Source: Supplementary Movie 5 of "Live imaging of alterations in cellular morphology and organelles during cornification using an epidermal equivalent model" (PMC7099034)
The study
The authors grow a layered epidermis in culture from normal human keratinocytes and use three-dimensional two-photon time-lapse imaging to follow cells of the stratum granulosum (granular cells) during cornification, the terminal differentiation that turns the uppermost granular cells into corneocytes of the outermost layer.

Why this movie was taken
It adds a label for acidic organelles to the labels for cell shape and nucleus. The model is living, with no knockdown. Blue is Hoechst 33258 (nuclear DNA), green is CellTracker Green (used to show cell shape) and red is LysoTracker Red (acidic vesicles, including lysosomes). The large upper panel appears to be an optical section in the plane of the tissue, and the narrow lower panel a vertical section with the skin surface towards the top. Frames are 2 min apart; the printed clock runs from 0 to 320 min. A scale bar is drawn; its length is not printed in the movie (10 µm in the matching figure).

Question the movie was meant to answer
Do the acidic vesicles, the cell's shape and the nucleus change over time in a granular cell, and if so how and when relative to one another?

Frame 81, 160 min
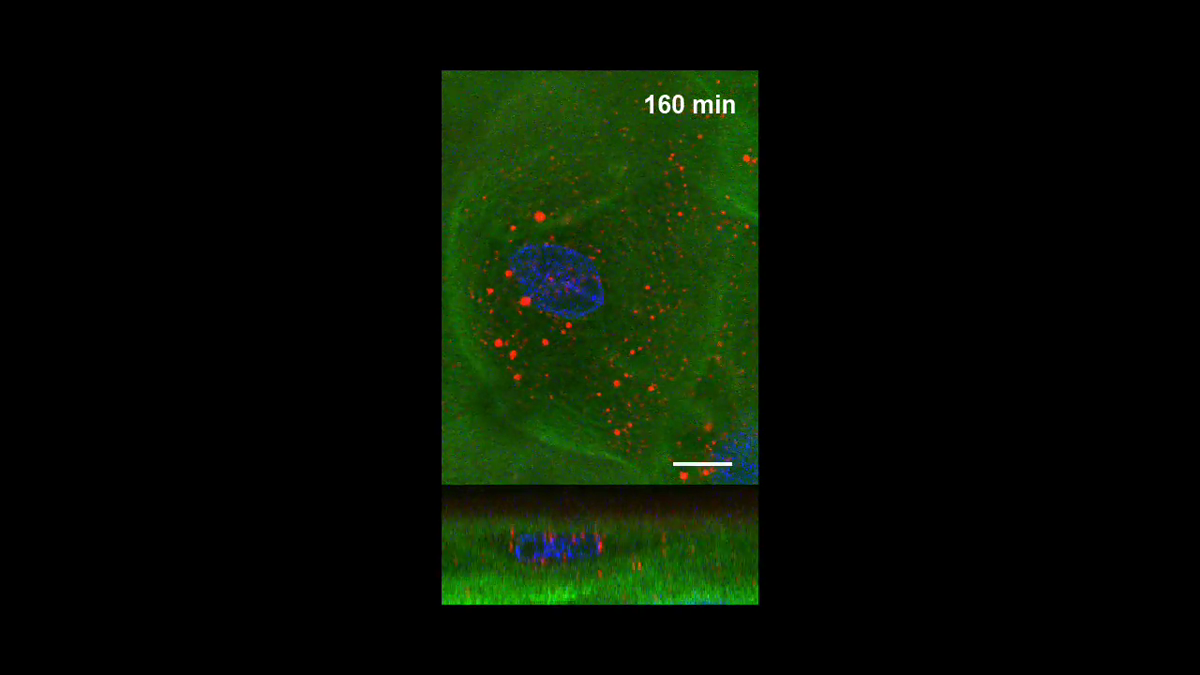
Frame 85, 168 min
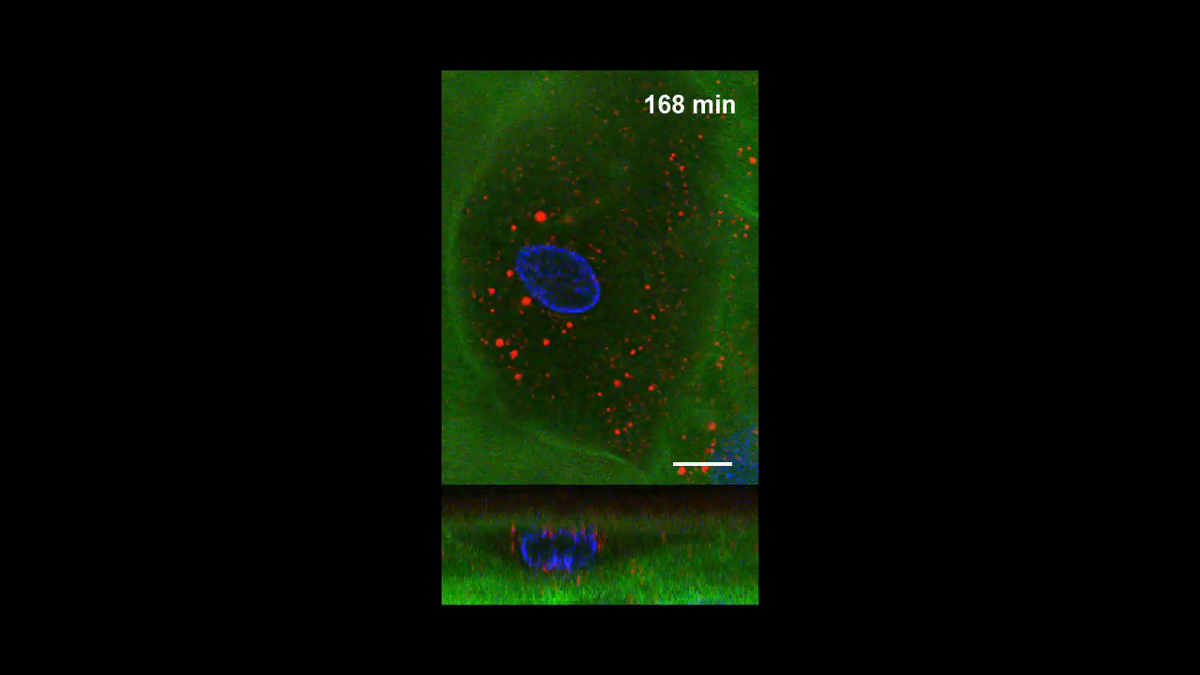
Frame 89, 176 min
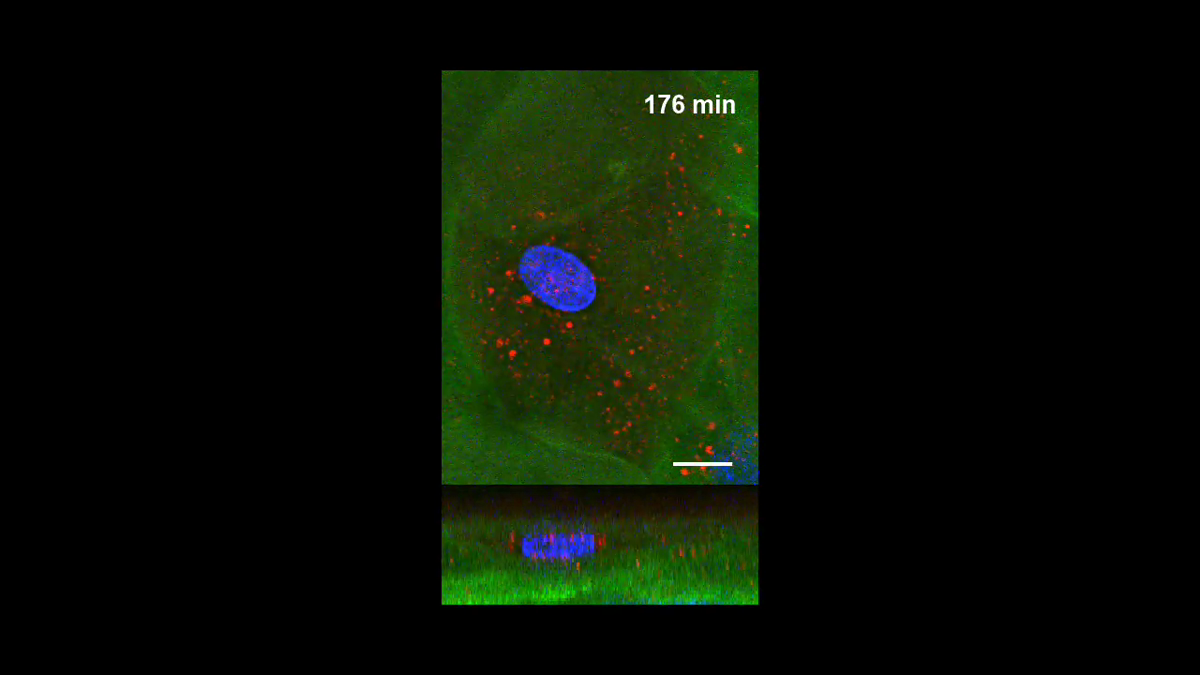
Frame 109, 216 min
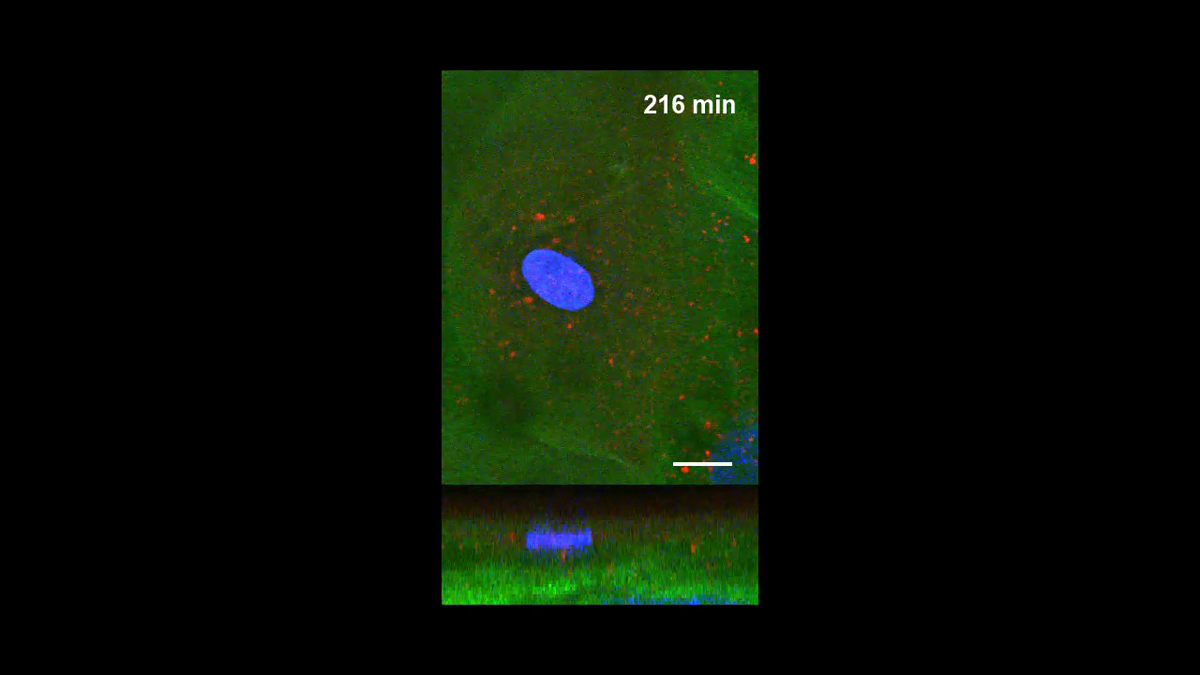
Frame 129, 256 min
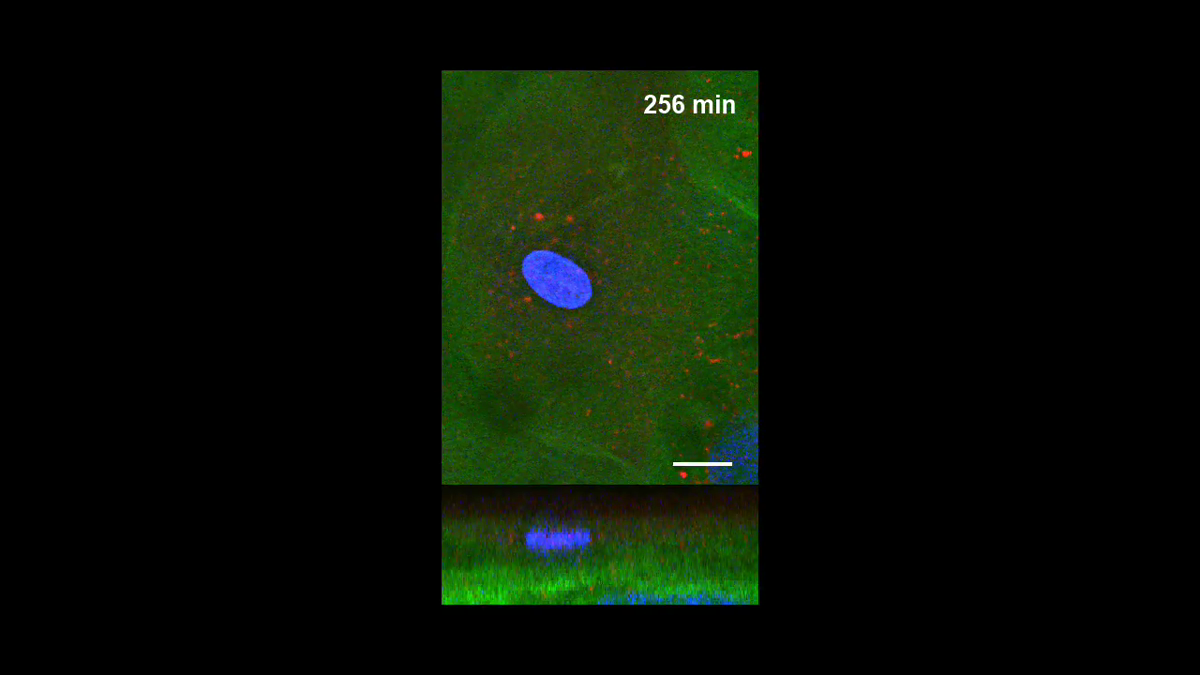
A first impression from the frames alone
Diffuse LysoTracker rises and plateaus before most acidic puncta disappear. Frames: diffuse LysoTracker signal rises from about 172 min and levels off near 182 min, while many bright puncta are still present. Most puncta fade later. Established: LysoTracker is a weak base that accumulates in acid compartments. Inference: either vesicles become leaky while still partly acidic, or the cytosol acidifies and holds dye, with vesicle loss as a later consequence. A one-step lysosomal burst fits poorly.

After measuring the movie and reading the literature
Dying skin cells redden before acidic vesicles vanish
As a granular skin cell flattens into a dead surface cell, its interior brightens within about ten minutes in a dye for acidic vesicles (4 of 4 control cells); in 2 of 3 cells where it could be tested most vesicles were still visible then, but other dyes brighten at the same moment, so this does not show that the cell turned acidic.

Not tested first: nothing here measures pH, vesicle damage or autofluorescence, and the order of events failed in one control cell.

A granular cell about to become a corneocyte swells and then collapses within minutes. The first reader saw that on collapse the whole cell turns diffusely red with LysoTracker while bright acidic vesicles remain. In that cell it is real: with vesicles masked, red goes from 20 at 168 min to 41 at 180 and stays near 40 to 320 min, while neighbours show no such step. Half the rise is reached at 174.5 min, within about a minute of the rebound of the cell-shape dye, so it belongs to flattening itself. The rise recurs in 4 of 4 control cells: two in this movie, one in Movie 8 and one in Movie 11.

The order is less general. In the main cell 25 of 35 tracked vesicles kept over half their brightness at the plateau and 9 of 35 at 216 min; in Movie 8, 42 of 64 at 81 min and 17 of 64 at 118. In the control half of Movie 11 only 4 of 94 were that bright before the rise began, perhaps partly because they left the plane. In the fourth cell too few spots could be followed. So the order holds in 2 of 3 testable cells, and vesicles already dim during the rise. A focal step at 184-186 min exaggerates the next drop in the main movie.

Light from the overlying cornified layer is not enough, since the new band lies at the depth of the flattened cell and is brighter. Green bleed-through alone fails, but red over the nucleus probably includes Hoechst bleed-through.

The proposed causes, acid cytosol or leaky vesicles, are only partly supported. In Movie 8 a mitochondrial and a cell-filling dye brighten at the same time and at least as strongly, and in Movie 6 so does CYTO-ID background: the cytoplasm becomes denser. In Movies 5 and 11 red rises more than the cell-shape dye, leaving room for a LysoTracker-specific part of unknown origin.

The source reports fading of vesicles after flattening and suggests leak or lost acidity. The colour change can be seen in its Fig. 2d and Supplementary Fig. 5 but is neither described nor plotted there, nor in Figs 4-6. Reviews and later work describe abrupt acidification of these cells in mouse; the primary paper could not be opened. One filaggrin-knockdown cell shows a weaker rise and earlier vesicle loss, a lead only. A ratiometric pH sensor with a dextran or galectin reporter, and an unlabelled control, would decide.

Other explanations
1. Cytosolic acidification holding dye, as main cause: about 20%. For: mouse granular cells undergo an abrupt pH fall in corneoptosis. Against: dyes that are not pH traps brighten together; siNC order. Not tested.
2. Vesicle leak as main cause: about 25%. For: cell 1 spots lose about 35% during the rise, Movie 8 about 32% by 81 min. Against: in siNC most spots are already dim before the rise and diffuse red stays at 7-9 meanwhile; diffuse red stays flat in cell 1 as remaining spots fade, although these are small (6.5 against 41), and in Movie 8 and siNC the diffuse level declines later (56 to 45, 30 to 22).
3. Light from the overlying cornified layer as sole cause: about 5%. Against: band brighter than that layer, cell outline, steady neighbours. It may contribute as the cell thins.
4. Bleed-through. Green alone fails: red/green 0.29 to 0.62. Blue probably adds to nuclear-area red: a second nucleus goes red 24 to 54 as blue goes 99 to 211, so nuclear red is not evidence of dye entry.
5. Autofluorescence of condensed cornified material in the red channel: not excluded.
6. Display rescaling: rejected, neighbours steady.

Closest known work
Nearest opened: PMC7099034 (source): same event, late loss of vesicle LTR and a leak-or-pH suggestion. What is left as new is the timed diffuse rise during flattening, and its order against single vesicles in 2 of 3 testable cells.
PMC10744242 (opened in parts, corneoptosis review): mouse granular cells, about 60 min high calcium then an abrupt pH fall; lysosome rupture 'thought' to release proteases. Same event and candidate mechanism; different species and probes, no vesicle time course in the passages read.
PMC11096370 (opened by passages): mouse, lower cornified pH zone arises from acidification during corneoptosis; genetically encoded sensor.
PMC8092586 (primary acidification paper): tried, not in the open collection, not read.
PMC9102150, PMC10459729, PMC12468283: search openings only (water content in corneoptosis; acridine orange for lysosome leakage; filaggrin phase separation).

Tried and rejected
Display scaling, repeated frames and drift as the cause. Green bleed-through alone. Overlying layer as sole source. Nuclear red as dye entry: dropped for Hoechst bleed-through. Depth-integrated dye budget: undecided. Claim that the order holds in every control cell: dropped after siNC. Movies 9 and 10 as KD/control comparison: rendered volumes, both show red in upper layers. Not run: Movie 7 (MitoTracker Red in the same detector), the best available dye check, because the five-movie limit was used.

